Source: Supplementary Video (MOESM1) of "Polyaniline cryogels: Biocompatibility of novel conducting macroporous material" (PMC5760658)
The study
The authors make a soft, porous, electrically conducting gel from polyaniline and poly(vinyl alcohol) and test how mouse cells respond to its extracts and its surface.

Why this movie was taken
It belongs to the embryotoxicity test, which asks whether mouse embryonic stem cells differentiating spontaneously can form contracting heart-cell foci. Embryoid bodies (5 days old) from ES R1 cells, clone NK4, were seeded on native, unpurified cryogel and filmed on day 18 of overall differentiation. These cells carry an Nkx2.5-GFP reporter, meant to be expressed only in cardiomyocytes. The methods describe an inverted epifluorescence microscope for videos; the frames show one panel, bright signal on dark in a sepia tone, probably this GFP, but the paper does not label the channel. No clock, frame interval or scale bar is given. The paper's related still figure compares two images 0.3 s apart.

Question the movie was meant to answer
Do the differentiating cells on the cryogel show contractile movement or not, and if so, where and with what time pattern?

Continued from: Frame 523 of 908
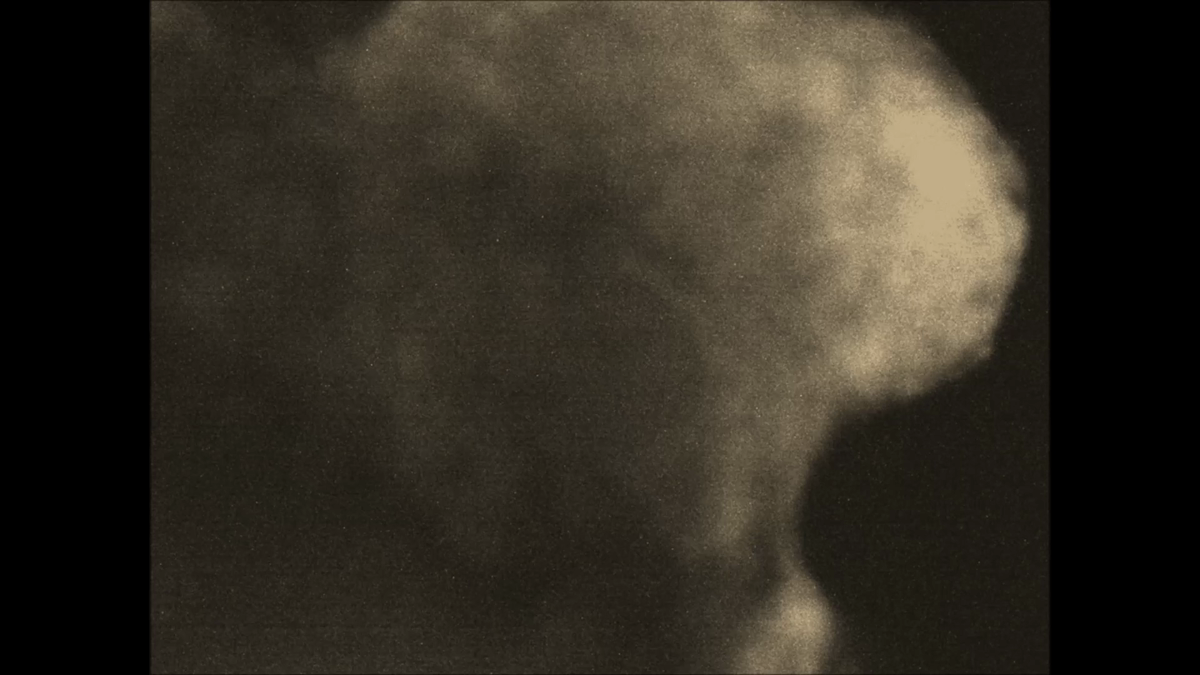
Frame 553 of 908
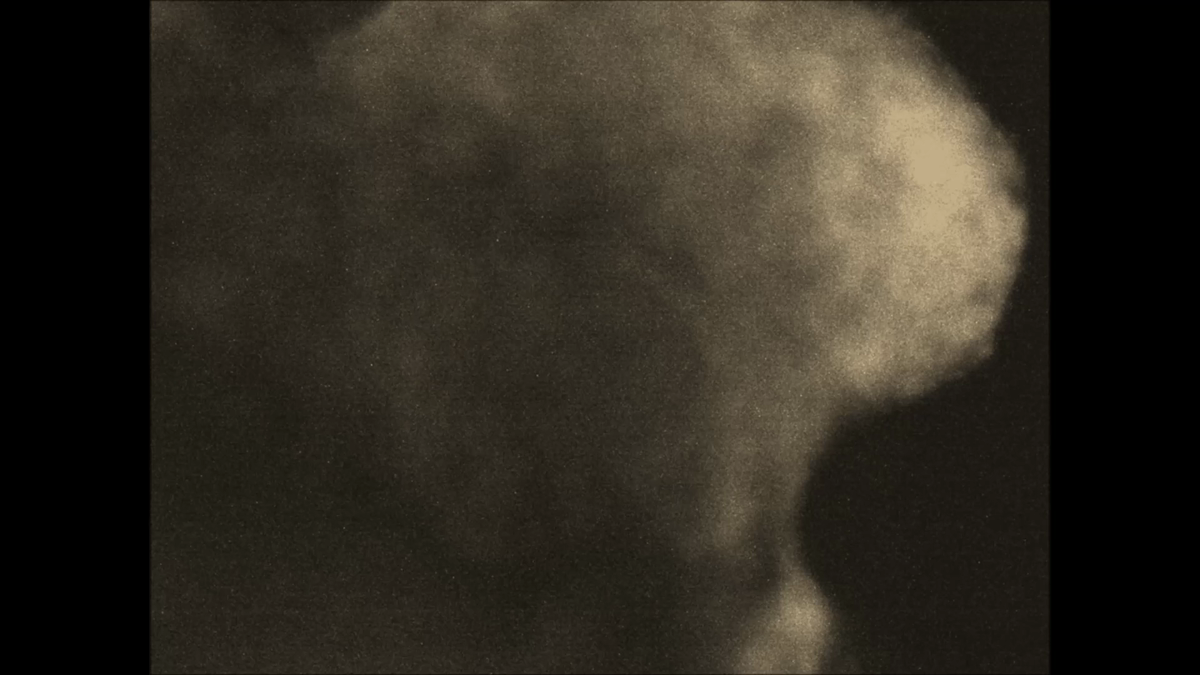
The cardiac-like tissue relaxes and then begins its next beat. By frame 533 the corner has filled out, the underside has dropped and the upper lobe has moved back, within about ten frames, which fits calcium removal, crossbridge detachment and recoil of stretched neighbouring tissue. It rests at 533 and 543. At 553 the corner tightens and the underside and second lobe are drawn up again, while the upper lobe has not yet moved, which is how the stroke near 513 began.

The new stroke starts about 40 frames after the previous start, close to the last gap of about 41. The pacemaker is therefore keeping a steady pace, and the tissue follows each impulse with a full rest in between.

The signal keeps fading through rest and stroke onset alike, so this is probably illumination, exposure or bleaching rather than loss of cardiac identity.

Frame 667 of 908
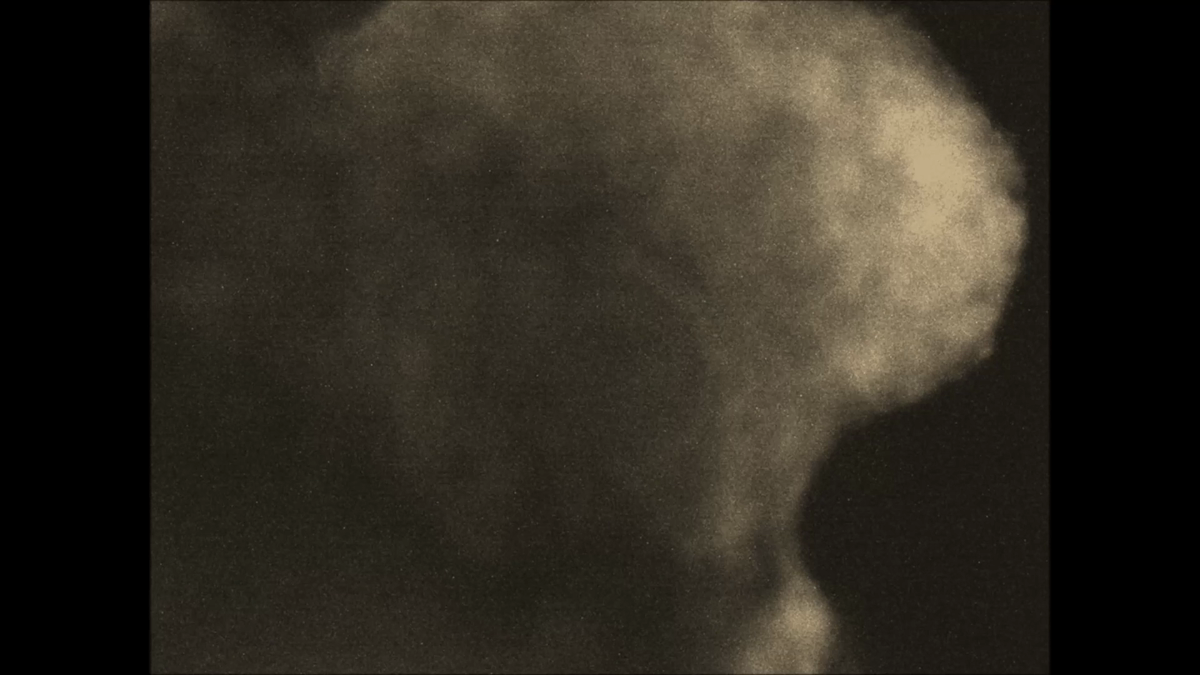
The cardiac-like tissue finishes one beat and makes two more, so regular beating persists on the cryogel without sign of contracture or tiring. The stroke that began at frame 553 continues near 563 and has released by 573. After a rest, full strokes follow near 603 and 645, each gone by the next camera picture, and the lobe is relaxed at 665 to 667. The corner and underside move up and the upper lobe moves down each time. The second lobe follows the corner about one third to half as far, which still points to coupled cells shortening in or behind the lobe and dragging their neighbours.

The beat at 645 is as large as the one at 603, so contraction is not weakening. The gaps are about 40, 45 and 43 frames. Given one picture about every ten frames, these are compatible with a steady rhythm near 42 frames, and no beat is skipped.

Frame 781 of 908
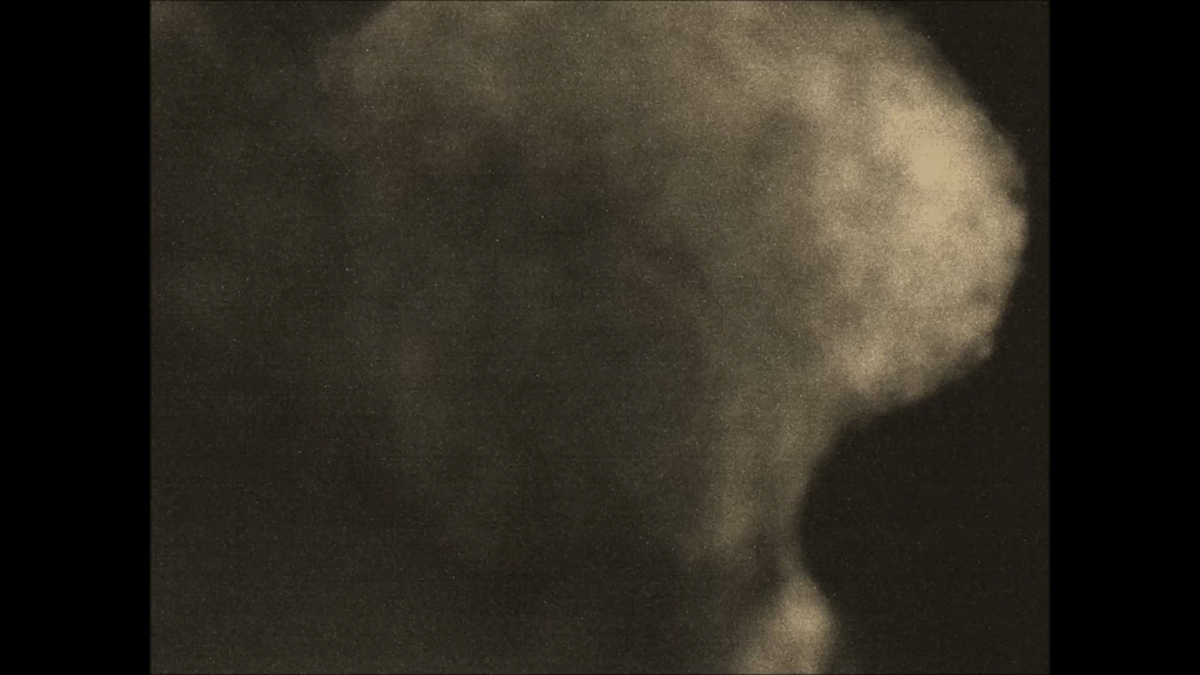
The cardiac-like tissue beats three more times here and is relaxed at the end. Strokes come near frames 685, 727 and 767. In each the corner tightens, the underside lifts and the upper lobe moves down, and the tissue is back at rest one or two camera pictures later, including at 781. The second lobe is drawn the same way less far, and the far interior stays still.

The gaps are about 42, 40 and 39 frames, so the pacemaker is steady and still very slightly quickening. Every cycle reaches the lobe, which argues against failed conduction or bursts of firing separated by pauses.

The strokes at 727 and 767 remain large, close to the size of those near 603 and 645. The repeated return to the same rest shape argues against contracture, and the nearly constant signal suggests that the reporter-positive cells persist.

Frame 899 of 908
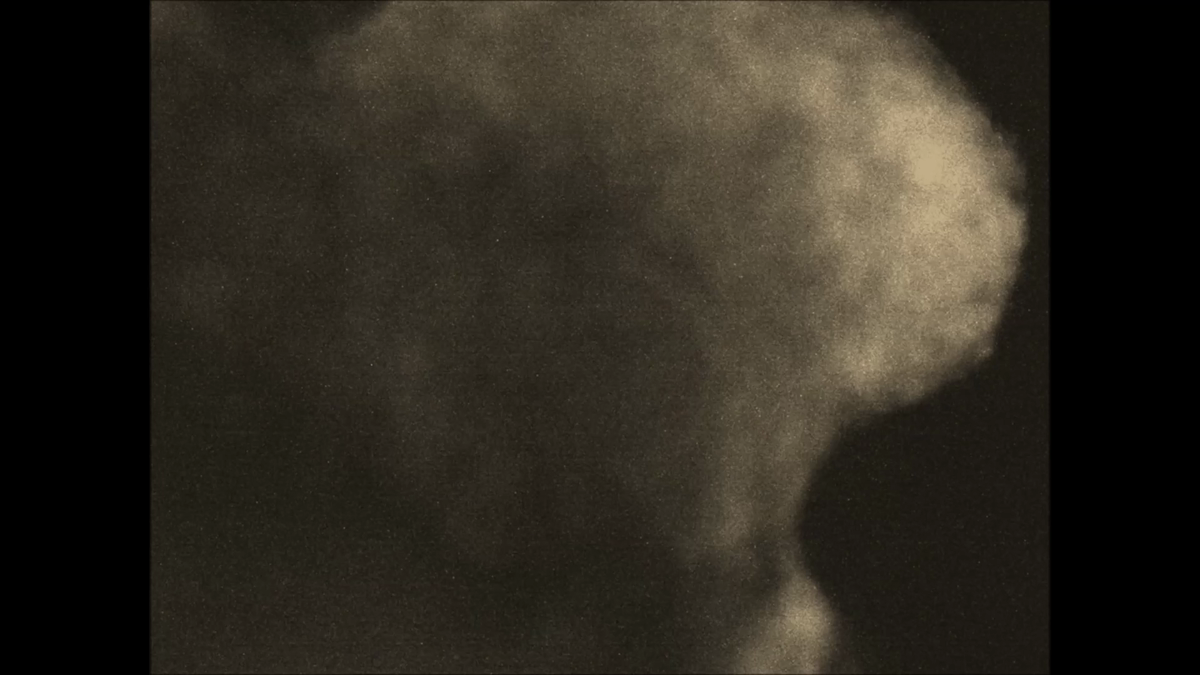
The cardiac-like tissue continues to beat, with three strokes near frames 807, 849 and 889, each preceded by a small onset picture about ten frames earlier. The corner and underside draw up, the upper lobe moves down, and the lobe is relaxed again within the next camera picture; at 899 it has just released. The second lobe follows first and returns early in each, again with the caution that row-by-row camera readout could create this order.

The gaps are about 38, 40 and 40 frames, so firing is neither slowing nor pausing. Each stroke is shared between two pictures, which makes it look smaller in either one, but the upper lobe moves as far as in earlier beats.

The lobe keeps its rest shape and most of its signal, so nothing suggests collapse or contracture. The tissue on unpurified cryogel is still contracting rhythmically here, at a faster pace than at the start.

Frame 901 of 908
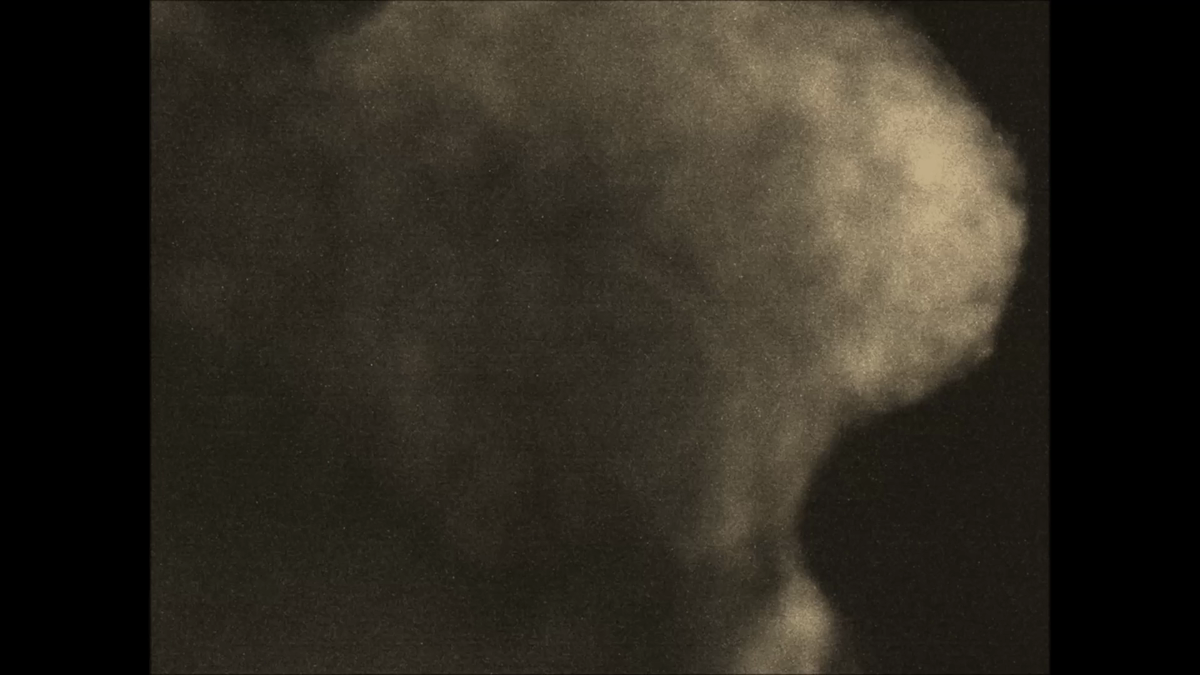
The cardiac-like tissue is shown at rest, just after the stroke near frame 889. The lobe's outline, the full corner at the neck, the internal patches and the second lobe all hold their positions. These two frames carry the same camera picture, so they give no independent evidence of stillness; the faint shifts in signal come from video encoding and not from the cells.

The coupled cells are probably between beats, with cytosolic calcium low and few crossbridges pulling. At the recent rhythm of about 40 frames, the next stroke would be due near 930, after the movie ends, so this rest is an ordinary relaxed phase and not a pause in pacemaker firing.

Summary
The stem-cell aggregate has become a cohesive mixed tissue on the cryogel, and part of it behaves like working heart muscle. In cardiac tissue generally, pacemaker-like cells fire, gap junctions spread the impulse, calcium drives sarcomere shortening, then calcium removal and elastic recoil restore the resting shape. The movie shows only the mechanical result. The corner between lobe and neck and the lobe's underside draw up and inward by about 2 to 3% of the lobe's height, the upper lobe moves down toward them, then all return. This happens 20 times: in the opening frames, then near frames 63, 135, 195, 247, 297, 349, 389, 431, 481, 523, 563, 603, 645, 685, 727, 767, 807, 849 and 889. Each stroke lasts one or two camera pictures of about ten frames, and none is skipped. The gap shortens from about 64 to 69 frames to about 40, where it settles. The lobe returns to nearly the same rest shape each time, without contracture or collapse.

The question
Yes: the tissue contracts rhythmically to the end of the movie. Movement centres on the lobe and its junction with the neck. The upper and lower sides of the lobe move toward each other while its centre and the far interior stay still, so drift is excluded and refocusing alone is unlikely. The pattern is regular, with a rate rising by roughly 60 to 70% over about the first half and then nearly steady. The movie gives no clock. If one camera picture is the 0.3 s step of the paper's still figure, which is a guess, the rate rises from about 30 to about 50 beats per minute. Without a control, the movie cannot show whether cryogel altered beating.

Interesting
The rhythm speeds up. Warming on the stage, the excitation light, recovery from handling or changing medium could each do this; human stem-cell-derived cardiomyocytes beat faster when warmed (PMC10098744). The quickening is certain in frames, if the camera kept a constant pace, but its cause is unknown. Recording with controlled temperature and varied light dose would test it.

The second lobe is drawn toward the main lobe, commonly a third to half as far as the corner. It may be dragged passively or contract weakly itself; both lobes carry signal, probably Nkx2.5-GFP, which marks identity and not force. Calcium imaging with connexin 43 and α-actinin staining would separate these.

Within a beat, the second lobe and neck appear to move before the upper lobe. This could be conduction, but timing follows image row so closely that row-by-row camera readout could explain it. Apparent weak beats, as at 481 and 523, are likewise strokes shared between two pictures. Faster imaging of voltage or calcium would settle the order.

Beating occurs on unpurified gel, although residual persulfate and small polar molecules account for much of polyaniline's toxicity to fibroblasts (PMC6419196). Comparing purified gel, unpurified gel and culture plastic would show whether they change rate or force.

